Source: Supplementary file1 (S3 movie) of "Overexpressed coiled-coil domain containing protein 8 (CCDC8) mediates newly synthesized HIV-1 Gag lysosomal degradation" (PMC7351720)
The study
The authors overexpress CCDC8, a membrane-associated human protein that they had earlier found to reduce HIV-1 production, in cultured human HEK293T cells and test what it does to the viral structural protein Gag.

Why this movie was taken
The earlier work used only fixed cells, so here Gag is followed in live cells. HEK293T cells were co-transfected with vGag-GFP (reports Gag) and mCherry-CCDC8 at a 1:2 molar ratio and imaged about 24 h later at 37 °C and 5% CO2 on an Olympus IX81 microscope. One panel, shown in pale grey-blue on black; the bright signal is presumably Gag-GFP, and no separate mCherry channel is evident. Images were taken every 10 s; total duration is not stated and no clock is visible in the frames supplied. The grid spacing is not given. The thin line is probably a particle track from the analysis software (Imaris and ImageJ were used), but the paper does not say so.

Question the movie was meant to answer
How do Gag particles move in a living cell that expresses CCDC8, where do they go, and how fast?

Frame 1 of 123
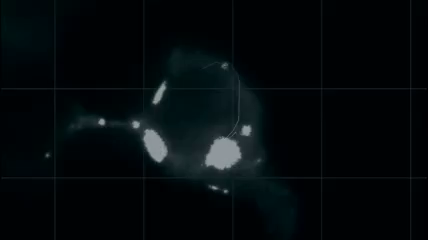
HIV-1 Gag is the structural protein that builds the virus particle. In infected cells it is made in the cytosol, reaches the inner face of the plasma membrane through its myristate and its affinity for PI(4,5)P2, multimerises there and buds out with ESCRT help. CCDC8 belongs to the 3M complex with OBSL1 and the ubiquitin-ligase scaffold CUL7, so it could plausibly divert Gag from budding toward internalisation or degradation. Following Gag live tests whether clusters stay at the surface or travel inward, and by what route and speed.

About a day after transfection, this cell already holds Gag, presumably the GFP signal, in very uneven pools. Faint diffuse Gag outlines the cell body around a large dark area that is probably the nucleus. Most signal sits in two large saturated bodies and an elongated patch near the cell edge, probably dense Gag accumulations, though membrane-bound and internal pools cannot be separated here. Two compact clusters lie along a thin process, and a dim punctum sits at the opposite side of the nucleus from the largest body. The thin line through that punctum, probably its computed track, skirts the dark area toward the largest body; no movement can be judged yet.

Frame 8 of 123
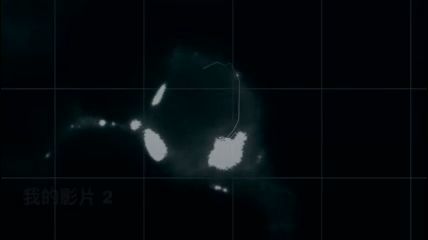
The small Gag cluster has begun to travel around the edge of the presumed nucleus toward the largest Gag body. It takes two steps along the drawn line, a short one almost at once and then one of about a fifth of the nuclear width, to the start of the line's long straight stretch, which supports reading that line as its track. All this happens within about 1 µm of the visible cell edge, if the nucleus is about 10 µm across. The cluster could therefore be sliding along the plasma membrane or riding beneath it in an endosome carried by a microtubule motor; two displacements cannot exclude drift or diffusion, and no carrier, membrane or microtubule is labelled. Near-identical images separate the steps, so the video probably holds each acquired image for about six frames. If each change is one 10 s interval, the longer step averages roughly 0.2 µm/s.

In the second step, the neighbouring satellite cluster joins the outline of the largest body. Gag pools may be coalescing there, although saturation means close apposition or overlap in depth would look the same. In the thin process, a small punctum now shows between the two clusters, and the one nearest the cell body looks larger; the elongated edge patch barely moves.

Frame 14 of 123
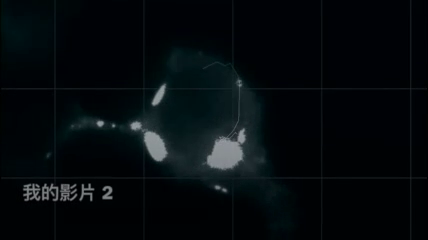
The tracked Gag cluster continues along the side of the presumed nucleus, taking a shorter third step, about an eighth of the nuclear width, down the straight stretch toward the largest Gag body. It still hugs the visible cell edge, so this movement is around the cell rather than clearly into it. Three successive moves in the same direction make directed transport more likely than diffusion, and fit a Gag-bearing vesicle carried along a microtubule, though gliding at the plasma membrane or drift of the cytoplasm remains possible. The cluster looks large and slightly split again, as it did at the start and unlike the last image, so a change of focus is a likelier reason than gain of Gag.

The satellite cluster separates again from the largest body, so the apparent joining noted earlier was contact or overlap rather than stable fusion. Gag pools here seem to touch and part while keeping their identity, at least over this step.

In the thin process, the outer cluster shifts slightly away from the cell body while the small punctum beside it holds its place, so the gap widens. The second large body and the edge patch stay nearly fixed, which argues against whole-cell drift carrying the tracked cluster.

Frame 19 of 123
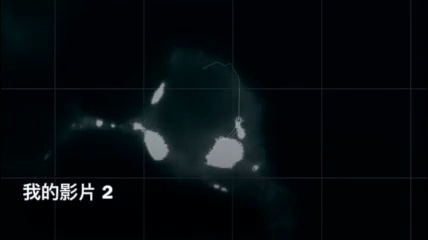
The tracked Gag cluster makes a long run along the flank of the presumed nucleus, leaves the cell edge and now touches the satellite cluster beside the largest Gag body. It covers almost the whole straight stretch in a single jump, about half a nuclear width and far more than any earlier step. Until now it had stayed within about 1 µm of the cell edge; it ends roughly 3 µm inside the projected outline, if the nucleus is about 10 µm across. This is the first movement that looks inward, though depth is not resolved. The jump fills one image change, probably 10 s, so its average speed is roughly half a micrometre per second. In HeLa cells, Gag-GFP carriers moving faster than that disappeared when microtubules were removed (PMC10891346), so a vesicle running on a microtubule, probably by dynein, fits better than free diffusion. The edge patch and second large body barely shift, so whole-cell drift cannot explain the run.

The tracked and satellite clusters now form a chain, but contact need not mean fusion. A separate punctum also appears on the outer side of the largest body, by arrival or by entering focus. At the base of the thin process, the near cluster narrows and seems to link to the second large body, perhaps through overlap.

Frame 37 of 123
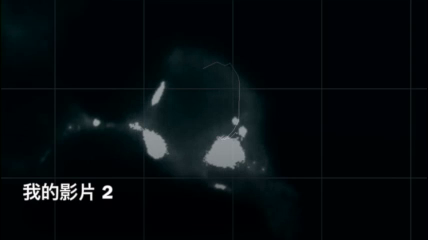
The tracked Gag cluster ends its long run and enters a phase of contact and separation beside the largest Gag body. It and the satellite first close up against that body until all three share one outline, which then grows a rounded lobe. Later two compact clusters stand clear of it again. Stable fusion is therefore not shown for all the arriving Gag; docking, partial exchange or overlap in depth would each fit. Which cluster is the tracked one is uncertain, since identities are lost during the overlap, and both are brighter than the tracked cluster was before its long run. Fast travel giving way to local shuffling suits a vesicle reaching a crowded region beside the nucleus. Late endosomes and lysosomes are not the obvious candidates, because in fixed cells Gag internalised with CCDC8 did not overlap the endolysosome marker CD63 (PMC4589731); no compartment is marked here.

The punctum beyond the largest body gives way to several smaller, dimmer ones, through dispersal or focus change, and the pair of puncta at the cell margin beyond that body closes up into one short rod. In the thin process, the outer cluster shifts slightly farther from the cell body and its small neighbour fades, while Gag at the process base briefly spreads toward the cell body and then draws back. The edge patch stays put, so Gag mobility differs sharply between pools.

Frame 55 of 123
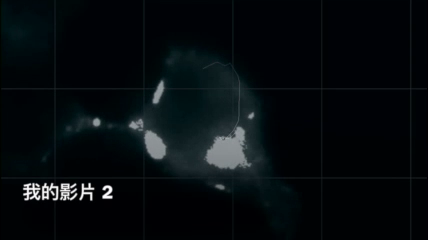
Gag traffic beside the largest body now runs in both directions. One of the two compact clusters leaves, first stepping back up the nuclear flank, then sideways toward the cell margin, where it slows. It looks smaller as it goes, through Gag loss or a focus change. Its path departs from the drawn line, which ends at the largest body, so the leaver is probably not the tracked cluster, which may have stayed with that body. The turn could reflect a vesicle switching from dynein to kinesin or changing microtubules, but a few steps cannot exclude passive movement, and arrival at the plasma membrane or budding is not shown.

The remaining satellite does the opposite, closing on the largest body until their outlines join, again by docking, fusion or overlap. At the base of the thin process, the near cluster detaches from the second large body and breaks into smaller pieces, so their earlier link was not stable. The edge patch and outer process cluster hardly move.

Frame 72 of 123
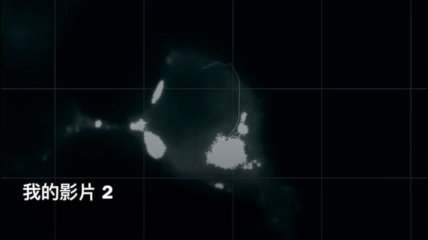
The Gag cluster that had moved toward the cell margin turns back, so its excursion was a short reversal, with no sign here of delivery to the plasma membrane or budding. It returns inward while looking very small, then lengthens and lines up against the satellite next to the largest Gag body. Going out and back would suit a vesicle with opposing dynein and kinesin motors, though loose tethering or passive jostling remain possible. The drawn track ends in a small tangle on the largest body, which fits confined movement after the long inward run.

The satellite meanwhile rounds up and stands almost clear of that body, again favouring reversible docking or overlap over complete fusion. Puncta reappear along the body's outer side, and the fragments at the process base regroup and touch the second large body. Because several sites brighten together, a slight focus shift probably contributes, so Gag gain cannot be assumed. The large bodies and edge patch stay put.

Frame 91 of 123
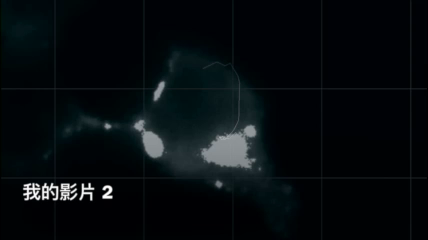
Gag is consolidating around the largest body. The cluster that had come back from the cell margin shrinks against the satellite and then disappears as a separate object, leaving one rounded satellite. Because the pair then stays single, merging is more likely here than in the earlier brief contacts, though one cluster hiding behind the other is still possible. The satellite briefly bridges to the largest body, then rounds up at its edge, so docking there still looks reversible.

The largest body itself spreads toward the second large body and takes in most of the puncta on its outer side. Clustering of Gag-bearing vesicles would fit, but so would Gag aggregation. Gag at the process base and in the outer process cluster shrinks meanwhile, so uniform brightening cannot explain the growth; a tilt in focus or saturation still could, and no Gag is seen moving between these sites.

The outer process cluster steps toward the cell body early on, reversing its earlier outward drift, then stalls. The edge patch remains anchored.

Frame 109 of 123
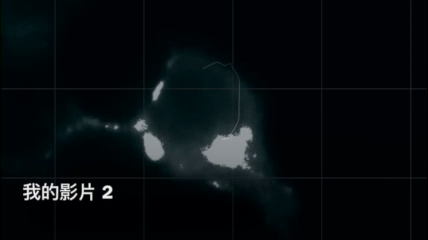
Gag keeps gathering at the largest body while small pools elsewhere come apart. The rounded satellite first touches that body, then joins it through a broad neck and stays as a lobe. This contact outlasts most earlier ones, so firmer docking or slow coalescence of Gag-bearing compartments is plausible, but the lobe keeps its shape and saturation hides any boundary between them, so complete fusion is not shown.

A small punctum stands clear again on the outer side of the largest body, so the earlier uptake of puncta there was at least partly reversible, or only overlap. In the thin process, the outer cluster resolves into two puncta lined up along its axis. Two vesicles separating on a shared microtubule would look like this, as would fission of one carrier. At the cell margin beyond the largest body, the punctum formed when a pair closed up earlier also divides briefly, then dims.

At the process base, Gag shrinks to a small fragment still bridged to the second large body, then regroups as a cluster that stands apart from it. That body and the edge patch remain anchored, and no new long-range run appears.

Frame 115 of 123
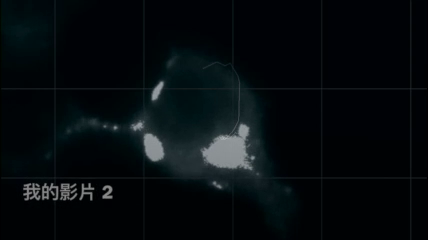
The satellite Gag cluster is loosening from the largest body again. The broad neck between them shrinks to a narrow contact, and the satellite regains its own small, compact outline beside the track's end. The firmer docking or slow coalescence I suggested last time therefore now looks less likely than reversible tethering or overlap, although a thin bridge or a focus change could still be involved.

In the thin process, the paired Gag puncta move slightly farther apart, mainly because the outer one steps away from the cell body. This supports two separate carriers, perhaps on a shared microtubule, but the step is too small to exclude local jostling. Gag at the process base shrinks and fragments, standing farther from the second large body, with no visible transfer into it.

All this happens in one image change, which the steady repeat of about six frames suggests is one 10 s interval, so the neck can narrow within seconds. The second large body and the edge patch remain anchored.

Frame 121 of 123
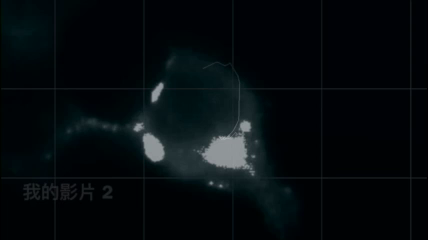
The satellite Gag cluster has almost come free of the largest body. It rounds up and a dark gap opens where most of the contact had been, but a thin, dimmer strand still joins them on one side. This strengthens the case for reversible tethering or overlap, and argues that the earlier broad neck was not complete fusion. Small puncta also stand apart along the outer side of the largest body while its inner edge becomes ragged, so Gag there is probably a dynamic cluster of carriers or aggregates rather than one sealed compartment.

At the cell margin beyond the largest body, the Gag punctum resolves into two well-separated ones again, by separation or fission. At the process base, the fragments compact into a tighter cluster. The paired puncta in the process lose more than half their peak signal, most likely by leaving focus, since bleaching or Gag loss would hardly be so abrupt.

These changes come in one image change, probably 10 s. The second large body and edge patch stay anchored: Gag travelled inward in this cell, but its destination and CCDC8's role remain unidentified without a compartment marker or CCDC8-free control.

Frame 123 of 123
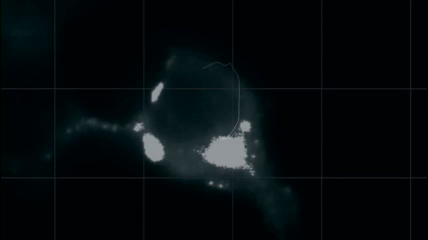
Gag does not visibly move over this interval. The satellite cluster stays almost clear of the largest body with its thin strand still in place, the two puncta at the cell margin stay apart, and the compacted fragments at the process base hold their shape. The video is probably repeating one acquired image, so this stillness does not show that transport has stopped or that the satellite's separation is lasting.

The thin process still holds a row of faint Gag puncta, so the sharp dimming noted last time did not empty it. A focus change or movement in depth remains likely; a fade added in editing does not explain it, because the large bodies and edge patch kept their brightness.

Overall, one Gag cluster followed the cell edge and then made a fast inward run, probably on microtubules, after which Gag near the largest body went through repeated contact and separation while other pools stayed anchored. Degradation there is possible, but no loss of Gag from that body was shown, and CCDC8 itself was not visible.

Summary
HIV-1 Gag normally gathers at the inner plasma membrane, multimerises and buds. About a day after transfection, this cell held Gag, presumably the GFP signal, in very uneven pools: two large bodies, an elongated edge patch and small mobile clusters. The video holds each acquired image for about six frames, giving 22 distinct images, or about 3.5 minutes if each change is one 10 s interval. From frames 1 to 19, one cluster moved in four same-direction steps: three short ones close to the cell edge, then a long run of about half a nuclear width along the flank of the presumed nucleus to the satellite beside the largest body, probably carried on a microtubule by dynein. By frame 37 it had entered a crowded zone where identities blurred. Between frames 37 and 72, one cluster, probably not the tracked one, went toward the cell margin and returned. The satellite joined the largest body by a broad neck at frame 109 but was almost free by frame 121, held by a thin strand. The largest body's outline broadened overall, though saturation and focus limit that reading. The second body and edge patch stayed anchored throughout.

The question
Partly answered. Gag moved in uneven, directed steps, then in local back-and-forth contacts (frames 1 to 19 against 37 to 121). The tracked cluster began within about 1 µm of the visible cell edge on the far side of the presumed nucleus and ended about 3 µm inside the outline, beside the largest body (frames 1 and 19). This suits internalisation, but with no membrane marker or depth its start at the plasma membrane is unproven. Its destination is unknown; in fixed cells, Gag internalised with CCDC8 did not overlap the endolysosome marker CD63, and blocking dynamin reduced its uptake (PMC4589731). If the nucleus is about 10 µm across, the steps averaged roughly 0.1 to 0.2 µm/s or less near the edge and about 0.5 µm/s in the long run, within the range of Gag-GFP carriers in HeLa cells (PMC10891346). One cell, with CCDC8 not visible and no CCDC8-free control, cannot show that CCDC8 causes this movement.

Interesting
First, the satellite repeatedly touched the largest body and separated or nearly did (frames 14, 109, 121). This could mean tethering or brief exchange between Gag-bearing compartments; I am fairly sure contacts are reversible in projection, unsure about real membrane contact. Test with three-dimensional imaging, early-endosome, LAMP1 and Rab7 markers, and photoactivatable Gag to detect transfer.

Second, the edge patch and second body stayed anchored while nearby clusters travelled. They could be membrane assembly sites, virus-filled compartments or aggregates. Their immobility is clear; their identity is not. FRAP, a membrane dye with TIRF, and correlative electron microscopy would distinguish these.

Third, the bright outer cluster in the process became two puncta by frame 109, which dimmed sharply at frame 121 while the large bodies kept their brightness. Carriers may be splitting or separating along a shared microtubule; confidence is low, because movement out of focus could contribute. Test with labelled microtubules, faster volumetric imaging, and nocodazole or dynein inhibition.

